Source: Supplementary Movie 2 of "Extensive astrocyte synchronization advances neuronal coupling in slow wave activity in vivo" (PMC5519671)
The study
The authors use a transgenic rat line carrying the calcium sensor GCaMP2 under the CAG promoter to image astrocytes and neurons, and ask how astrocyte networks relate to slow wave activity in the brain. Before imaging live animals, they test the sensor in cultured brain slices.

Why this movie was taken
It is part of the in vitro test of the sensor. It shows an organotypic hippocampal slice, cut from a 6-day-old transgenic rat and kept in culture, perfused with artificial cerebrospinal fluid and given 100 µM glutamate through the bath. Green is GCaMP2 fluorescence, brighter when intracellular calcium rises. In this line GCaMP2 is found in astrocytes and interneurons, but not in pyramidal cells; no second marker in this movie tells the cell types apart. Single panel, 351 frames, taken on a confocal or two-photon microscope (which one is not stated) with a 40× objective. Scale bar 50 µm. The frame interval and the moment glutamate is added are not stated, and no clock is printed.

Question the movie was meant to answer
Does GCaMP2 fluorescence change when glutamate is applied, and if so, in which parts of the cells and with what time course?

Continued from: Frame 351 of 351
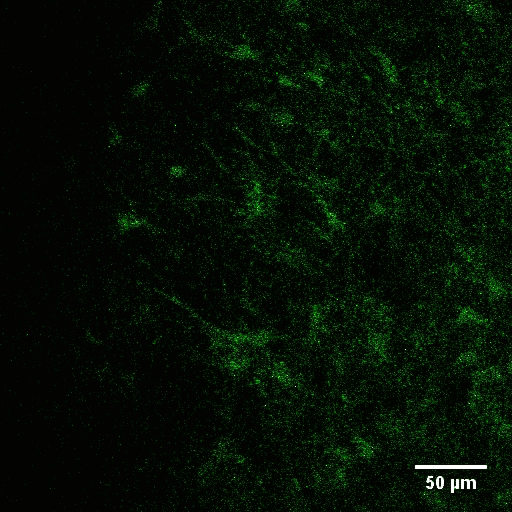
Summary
In this slice, astrocytes and interneurons carry GCaMP2, and bath glutamate can raise their calcium through IP3-driven store release or receptor-gated entry. The labelled cells were quiet for about 80 frames. A response began in thin branches at the margin at 82 to 89 and moved inward, reaching deep somata by about 101, when the most tissue was active and the haze of fine branches was about a tenth brighter. Many cells oscillated at once, every 7 to 8 frames. After a lull near 130, cells cycled out of step to about 260, with transients growing longer and intervals stretching to 14 to 20 frames. The last strong somatic transients came at 283 to 288; afterwards mainly two processes still fired, at 302 to 308 and 331 to 335.

At 351 the structures seen at frame 1 are still recognisable, but most are a quarter to a half dimmer. Much of that loss came at 235 to 266 and included cells that never cycled, so bleaching or a depth change contributes. Store release with SERCA reuptake probably explains the cycling.

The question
The movie answers most of this. GCaMP2 fluorescence does change, in somata and in processes: the rounded soma and the long process roughly double or more during a transient. The time course is a fairly abrupt onset, fast early oscillations, slower asynchronous ones, then near silence after about 291. Some cells differ: the broad central soma gave four quick transients and then a raised plateau. At any moment only a small part of the tissue is bright, whereas in the paper's ATP movie about half of it rises together in one lasting wave.

The quiet baseline and the inward order of onset fit glutamate arriving from the bath, but its addition is unmarked, no vehicle control is shown, and the unknown frame interval prevents conversion to seconds. Cell type is unresolved; in striatal slices, mGluR5-dependent store oscillations occur in both neurons and astrocytes (PMC3893197).

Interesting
First, the oscillations slow. The outer soma's interval went from 7 to about 15 frames and its transients from 3 to 7, and other cells did the same at their own pace. Slower store refilling, IP3-receptor recovery or partial receptor desensitization could do this. I am confident of the slowing, less of the mechanism. An mGluR5 blocker, SERCA inhibition and tetrodotoxin, with timed frames and an astrocyte marker, would test it.

Second, waves run inward along processes. The long process lit from its upper stretch inward over about 40 µm in 2 to 5 frames at 198, 215, 232, 249 and 269. The curved branch fired about every 15 frames and led its soma at 195, 212 and 229, while other firings, as at 178, 238 and 254, raised the soma little or not at all. Conditional spread to the soma is known in mouse hippocampal astrocytes (PMC11089000). Confidence is fairly high for the order.

Third, spread between cells is not supported. The outer and rounded somata, and the long process and the soma near its tip, seemed to follow one another, but each kept its own interval and the order slipped or reversed. Confidence is moderate; gap-junction or ATP-receptor block with volume imaging would settle it.

